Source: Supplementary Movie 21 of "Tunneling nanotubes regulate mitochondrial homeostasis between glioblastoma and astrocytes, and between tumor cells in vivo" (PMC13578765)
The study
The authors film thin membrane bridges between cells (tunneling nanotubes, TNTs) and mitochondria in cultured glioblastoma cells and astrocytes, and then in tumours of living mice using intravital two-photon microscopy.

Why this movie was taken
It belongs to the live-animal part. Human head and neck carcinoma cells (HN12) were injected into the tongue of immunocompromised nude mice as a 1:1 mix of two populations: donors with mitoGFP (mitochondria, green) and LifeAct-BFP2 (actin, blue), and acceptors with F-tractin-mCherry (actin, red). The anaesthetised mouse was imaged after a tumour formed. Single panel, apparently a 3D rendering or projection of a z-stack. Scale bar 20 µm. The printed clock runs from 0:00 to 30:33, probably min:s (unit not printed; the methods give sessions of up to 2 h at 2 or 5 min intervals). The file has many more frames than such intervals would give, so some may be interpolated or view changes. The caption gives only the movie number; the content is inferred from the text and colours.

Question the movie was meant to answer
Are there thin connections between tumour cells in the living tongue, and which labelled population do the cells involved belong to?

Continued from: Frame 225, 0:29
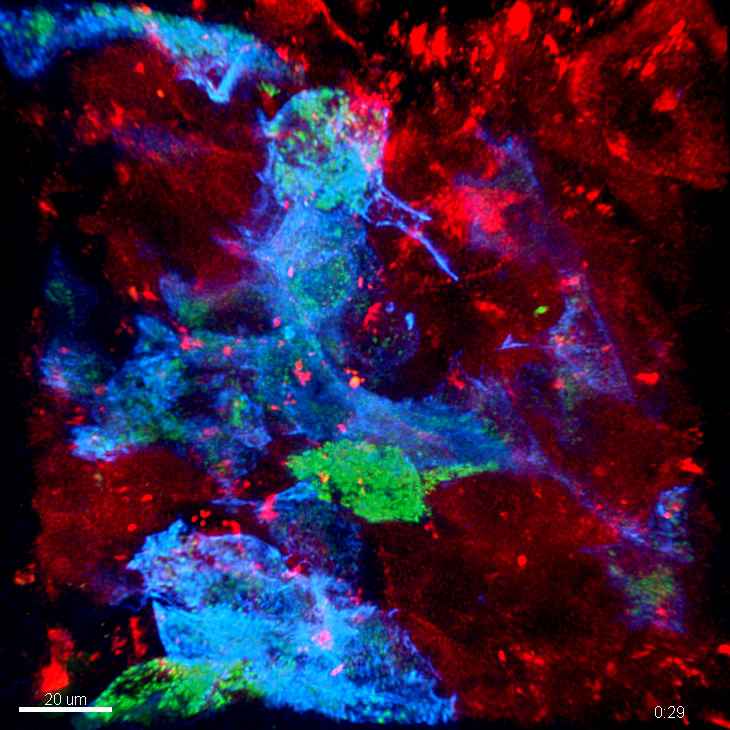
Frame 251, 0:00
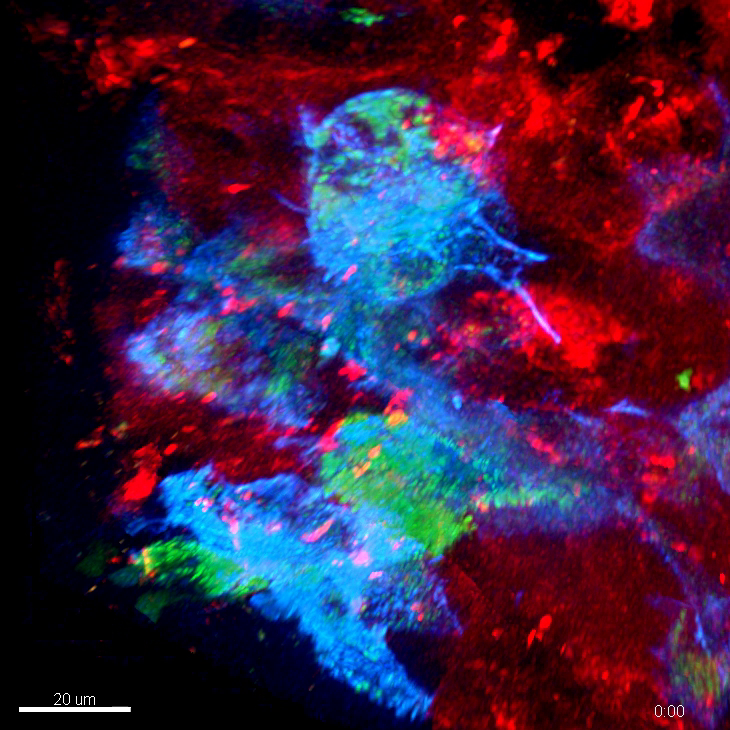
No biological time passes from 0:29 back to 0:00, and the tumour is then seen from a tilted, closer angle, so shape changes here are not cell movement. What the tilt reveals is depth. The bright mCherry mass facing the short branch swings from roughly 17 µm to about 5 µm from the long tip, and now lies behind or in front of the shaft. It therefore sits at another depth, and its apparent contact with the shaft is not a donor–acceptor bridge. My earlier gap measurements, including 7.5 µm to this mass, were projected distances only.

The round body beside the donor column slides away from the bright LifeAct and mCherry fragments that seemed to lie inside it, and keeps only its thin LifeAct rim and mitoGFP puncta. The fragments were thus overlap, so they no longer support a dying cell or one that had engulfed debris.

The gap to the opposite donor's spike stays near 17 µm, so that separation is not simply hidden by the first viewing angle. The long branch's roots now line up with the lower donor and the short branch with the rounded one above, which modestly supports two neighbouring donors of origin, although these bodies overlap.

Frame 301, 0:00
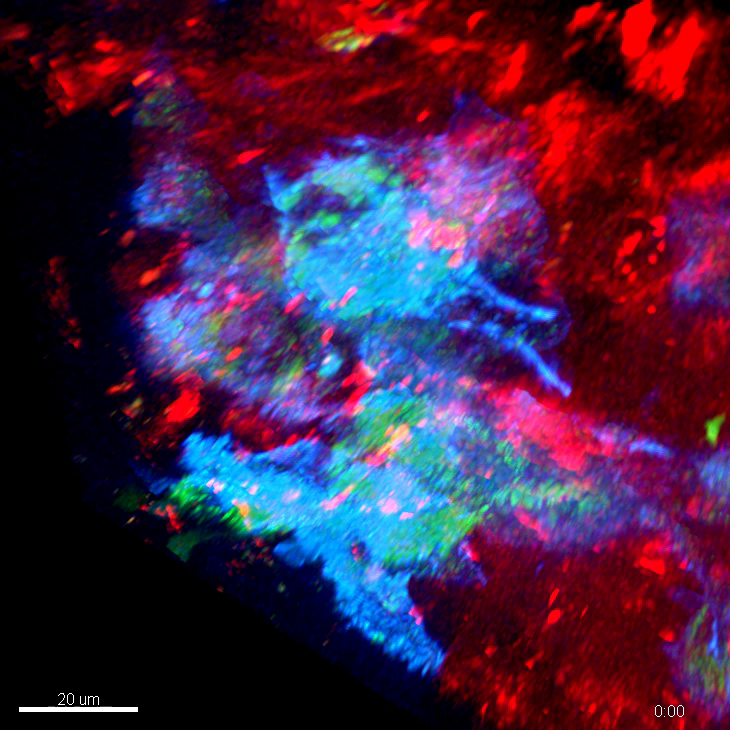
No biological time passes: the clock stays at 0:00 while the view tilts further, so the rounded donor's apparent flattening is perspective. The bright mCherry mass slides from behind the long shaft to beyond its tip, and the shaft loses most of its mixed signal. Its core is therefore LifeAct-labelled donor actin, with no evidence that it incorporates acceptor F-tractin.

The round body with its curved LifeAct rim and fine mitoGFP puncta slides up behind the branches and struts, so it now seems to frame them. It arrives there by tilt alone, from its earlier place beside the donor column, so it lies at another depth and is not a lamella carrying the branches. The branches therefore remain free-standing actin protrusions.

A second dim LifeAct body with mitoGFP emerges from behind the rounded donor, overlapped by mCherry. The gap to the opposite donor's spike remains roughly 14–16 µm and the separate mitoGFP body appears about 25 µm from the tip, so neither is visibly joined.

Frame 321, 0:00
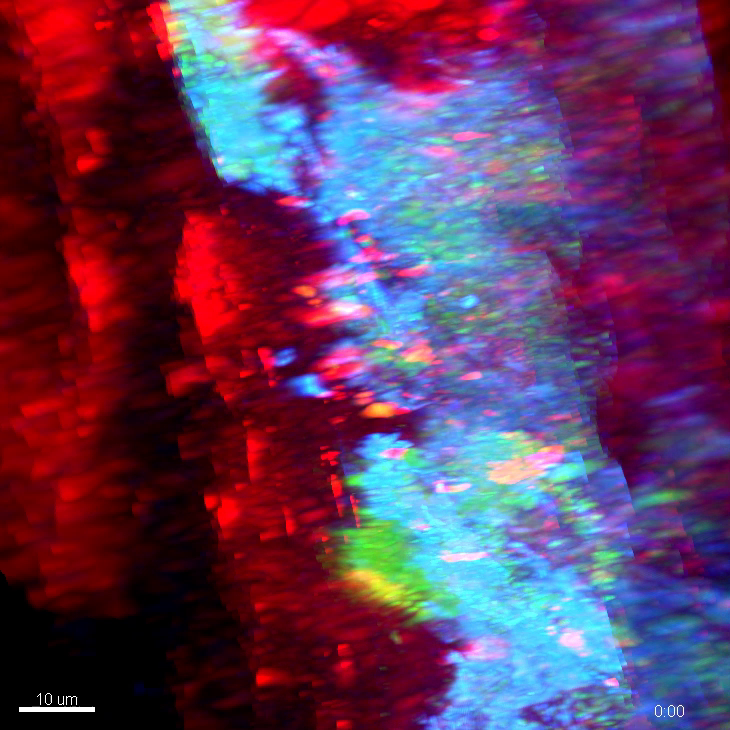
The tumour is still at clock 0:00, so no biological change occurs as the view swings towards edge-on, but it shows how the two populations are stacked. mCherry-rich tissue emerges beside the donor column at another depth, so acceptors, perhaps mixed with autofluorescent stroma, probably lie above or below the donors as well as around them. Contacts could form in that direction, where axial blur is worst.

During the tilt, the round body's curved LifeAct rim separates from the long shaft's tip, which confirms that the body lies at another depth and does not carry the shaft. The shaft finally merges with overlapping donor signal, so its ends cannot be judged.

A mitoGFP-rich body about 10 µm across comes into view at the donor–mCherry border, probably the donor with weak LifeAct seen earlier. Its mixed mitoGFP–mCherry edge could be simple overlap, and nearby LifeAct fragments form no continuous bridge, so neither shows transfer.

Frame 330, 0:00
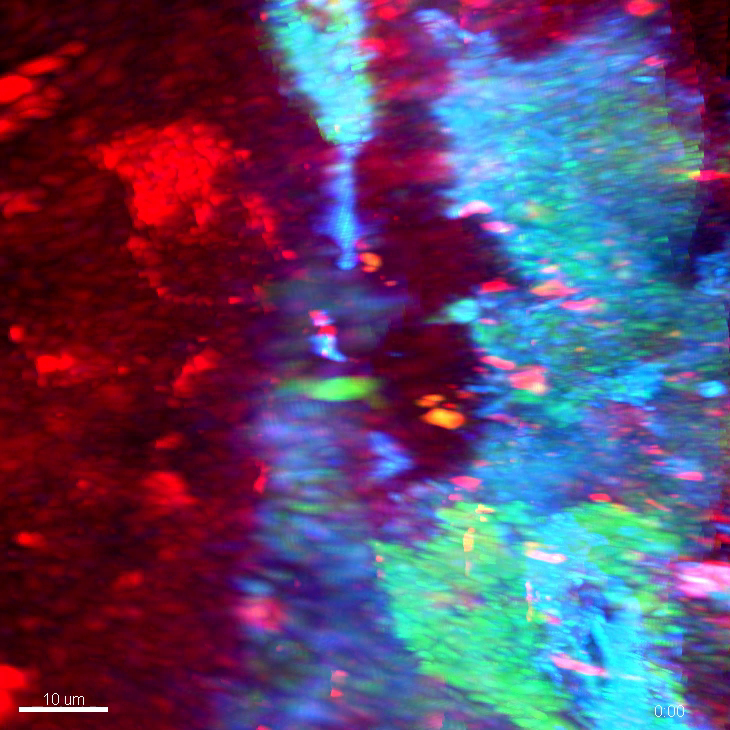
The tumour has still not advanced past clock 0:00, so no cell moves or extends here. As the view swings beyond edge-on, a LifeAct-rich process clears the overlapping donors. It is probably the long shaft I described as merging with them, although its identity cannot be followed with certainty. It leaves a tapered donor end and shows about 14 µm of length and 2–3 µm of width. Stacked branches or axial blur could broaden a thinner protrusion.

The tip at first seems to meet a small LifeAct- and mitoGFP-positive body, but rotation separates them by about 12 µm, so that apparent donor-to-donor contact was overlap. Mixed-signal specks also cross from one side of the tip to the other, placing them at another depth. A LifeAct fragment with mCherry specks remains about 9 µm beyond the tip, with no visible join.

The mitoGFP-rich donor loses its mixed mCherry edge, favouring overlap over mitochondrial transfer there. The process thus remains donor actin without a demonstrated partner.

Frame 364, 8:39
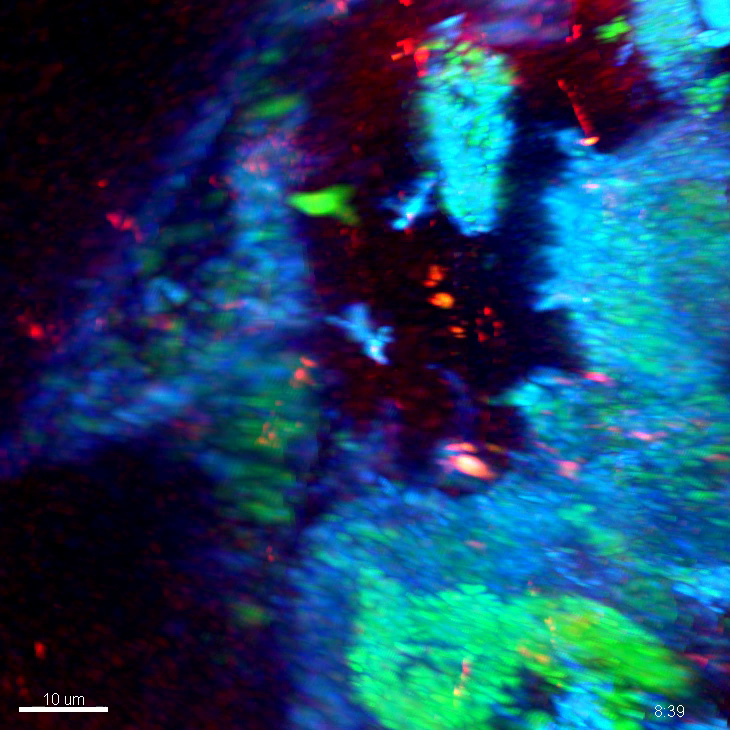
The donor protrusions most likely persist through 8:39. The clock advances while the view swings back, so the long LifeAct shaft's apparent shortening, from about 14 to 7–8 µm, fits foreshortening; the steadier views showed no such retraction. As the shaft turns, its stacked branches separate into a fork, which explains its earlier edge-on thickness. One thin root reaches the rounded donor.

Early in the interval, the shaft's tip overlaps mCherry specks at the edge of a beaded outline around a dim oval, perhaps an acceptor's cortex. This is the best hint yet of acceptor contact, but no join is resolved. Diffuse F-tractin drops most sharply at about 3 minutes, though rotation contributes. The opposite donor's spike now clearly sits on a thin LifeAct stalk, still unconnected to the shaft.

A straight mCherry process about 8 µm long also comes into view, ending against another donor's edge. It could be an acceptor protrusion, an autofluorescent fibre or an axially blurred spot.

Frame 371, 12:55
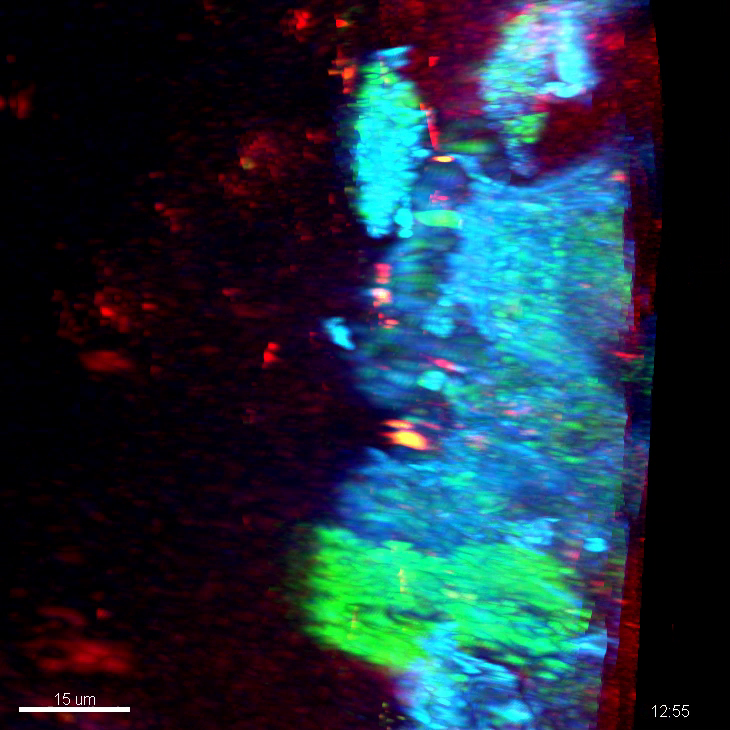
The donors show no clear growth or withdrawal from 8:39 to 12:55. The view swings toward edge-on, so the rounded donor narrows to a slab and the other donors' sweep past it is perspective.

The rotation tests the proposed connections. The long shaft's fork folds behind the foot of the rounded donor and probably reappears on its far side as a small LifeAct tip, so its length cannot be judged. The opposite donor's spike and the LifeAct fragments that overlap the round body face-on nearly coincide at first, then part to about 14 µm; they lie at different depths, with no actin between them. The mitoGFP body crosses behind the rounded donor to its other side, so neither that apparent contact nor its closeness to any protrusion shows transfer. The elongated donor also enters, its bright forked arm roughly 20 µm from the small projection on the rounded donor, mostly across the depth of the tissue.

The straight mCherry process keeps one end at a LifeAct-positive ridge on the column donor through this limited swing. Contact is possible, but so are a fibre or overlap, and membrane continuity is unproven.

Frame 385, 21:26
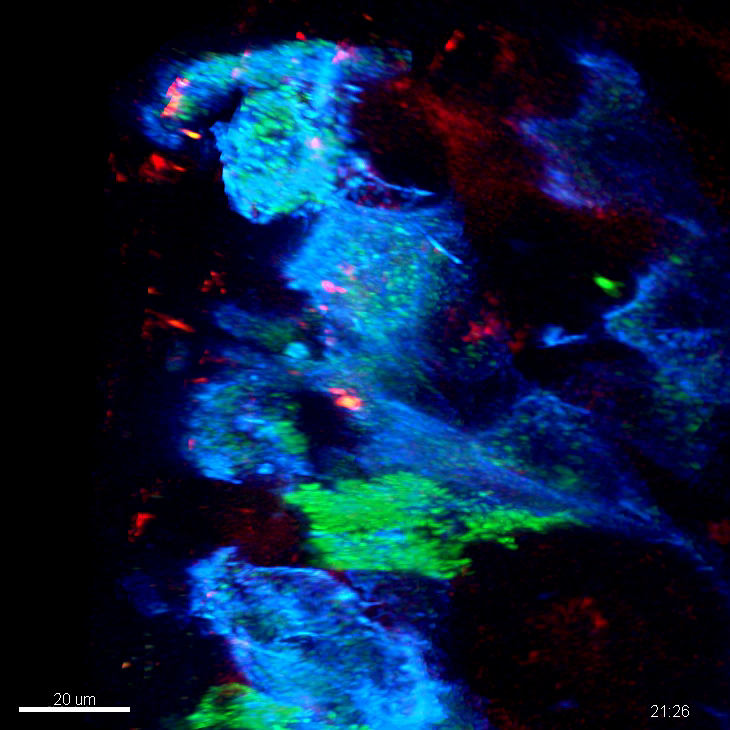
The donors most likely hold their protrusions steady through 21:26. The view swings from edge-on back toward the face of the sheet, so the rounded donor's apparent broadening is perspective.

The straight mCherry process slides across the rounded donor and out past its opposite edge, breaking into a patchy cluster. It therefore lies at another depth, and its earlier closeness to a donor edge was overlap, not acceptor–donor contact.

Near edge-on, at about 14:44, the elongated donor's forked arm still lies roughly 15 µm from the rounded donor's projection, before the turn carries one behind the other. Their contact in face-on views may therefore be overlap.

The rounded donor's forked protrusion reappears as two thin pieces: one, about 15 µm long, leaves its edge, and the other, about 8 µm, overlies the column donor. No join shows, but dim actin would be lost against that cell, so their origin stays open. The gap to the opposite donor's spike remains open.

The mitoGFP body moves clear of the column donor into dim tissue, so that overlap showed no transfer. Diffuse F-tractin brightens for one volume near 18:23 and falls back, a detection or depth flicker.

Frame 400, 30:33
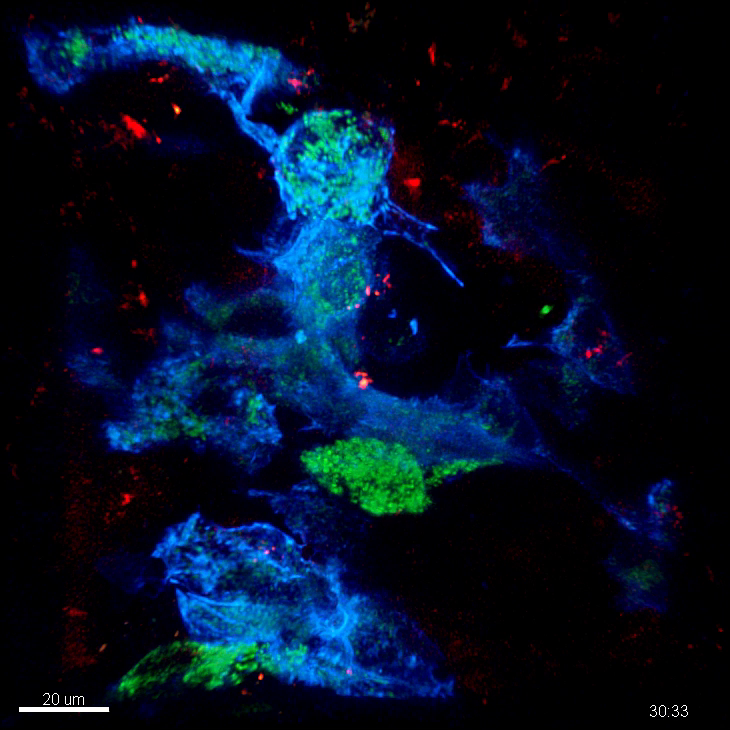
The donors most likely keep their protrusions through 30:33; the view swings back to the face of the sheet and widens, so their apparent spreading apart is perspective.

The tilt tests the donor–donor link seen face-on. The rounded donor carries its own LifeAct-rich projection, about 13 µm long and 3 µm thick, and in the tilted views up to nearly 29 minutes its tip stands clear of the elongated donor's forked arm. The two line up into one continuous-looking arm only as the view becomes face-on. They therefore most likely end at different depths, so no bridge is shown, although contact in the last two minutes cannot be excluded. At 0:00 this projection was only a stub of 3–4 µm face-on, so the rounded donor probably extended it, unless a depth shift exposed it.

The 8 µm LifeAct piece lengthens into the familiar shaft of about 21 µm, close beside the short branch, so it was the shaft's outer part. The shaft's tip remains about 17 µm from the opposite spike.

Bright LifeAct fragments slide from the column donor across the round body's outline, so they lie at another depth, as do mCherry specks. Diffuse F-tractin is now too weak to exclude acceptor contact.

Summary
Donor HN12 cells in this tongue tumour form an elongated, branching network among mCherry-rich, probably acceptor, tissue. LifeAct marks actin-supported spikes, thicker arms and a branched protrusion beside the rounded donor. In face-on views its shaft stays about 21–24 µm long from 0:00 to 30:33, with no visible growth or collapse. That stability suggests bundled actin, perhaps an anchored tip. A strut links its two branches, and a mitoGFP spot stays at their junction through the closest views; no organelle moves along it.

The main change over time is in the rounded donor. A LifeAct stub 3–4 µm long on its corner becomes a projection about 13 µm long, and face-on its gap to the elongated donor's forked arm closes from about 7 µm at 0:00 to none by about 15 minutes. Tilted views from 23 to nearly 29 minutes still show the two apart, so the closure is most likely overlap in depth. Diffuse F-tractin fades almost completely within 20 minutes, with a large step near 3 minutes and one-volume flickers near 13 and 18 minutes, while LifeAct keeps its brightness; bleaching and depth or detection changes probably all contribute. Replays, perspective and rotations explain most other apparent movements, including the apparent narrowing toward the opposite donor's spike.

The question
The movie answers partly. Living tumour cells do carry thin protrusions: the donor's shaft is sharp at 0:00, 12:04, 18:51 and 30:33, but its tip has no visible partner. No cell-to-cell bridge of either kind is proven. The link between the elongated and rounded donors looks continuous face-on at 18:51 and 30:33, but rotation separates the two arms. A drawn-out arm between two donor-labelled patches at the lower border of the dim region remains a donor–donor candidate, but it is 1–2 µm thick, more than the usual TNT limit of about 1 µm [PMC6997949], and could be one stretched cell. No donor–acceptor bridge is resolved: rotations separated several apparent contacts, and fading F-tractin could hide others. Mitochondrial transfer is not shown.

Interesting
1. The rounded donor seems to extend a thick LifeAct projection toward its neighbour by some 10 µm in 30 minutes, roughly 0.3 µm per minute. I am fairly confident that more of it is seen and that it does not join the arm before 29 minutes, but less sure that it grew, because a depth shift could reveal an existing arm. Drift-corrected stacks every minute with a membrane marker would separate these; photoactivating a cytosolic dye in one donor would test continuity.

2. The mitoGFP spot stays at the shaft's branch point. A mitochondrion may be anchored there to supply local ATP or calcium buffering. Its mCherry overlap vanishes within minutes while its mitoGFP persists. I am fairly sure it stays put, but less sure it is a mitochondrion. A second mitochondrial marker, a spectral autofluorescence check and correlative electron microscopy would help.

3. A round body beside the donor column keeps a faint LifeAct rim and mitoGFP puncta through 30:33. The bright LifeAct and mCherry fragments that seem to lie inside it slide out of its outline whenever the view tilts, so they do not show a dying or engulfing cell. It may be a dim donor cell seen through its thin cortex. My confidence is high that the fragments are separate and low about the body's identity; membrane and nuclear markers would settle it.

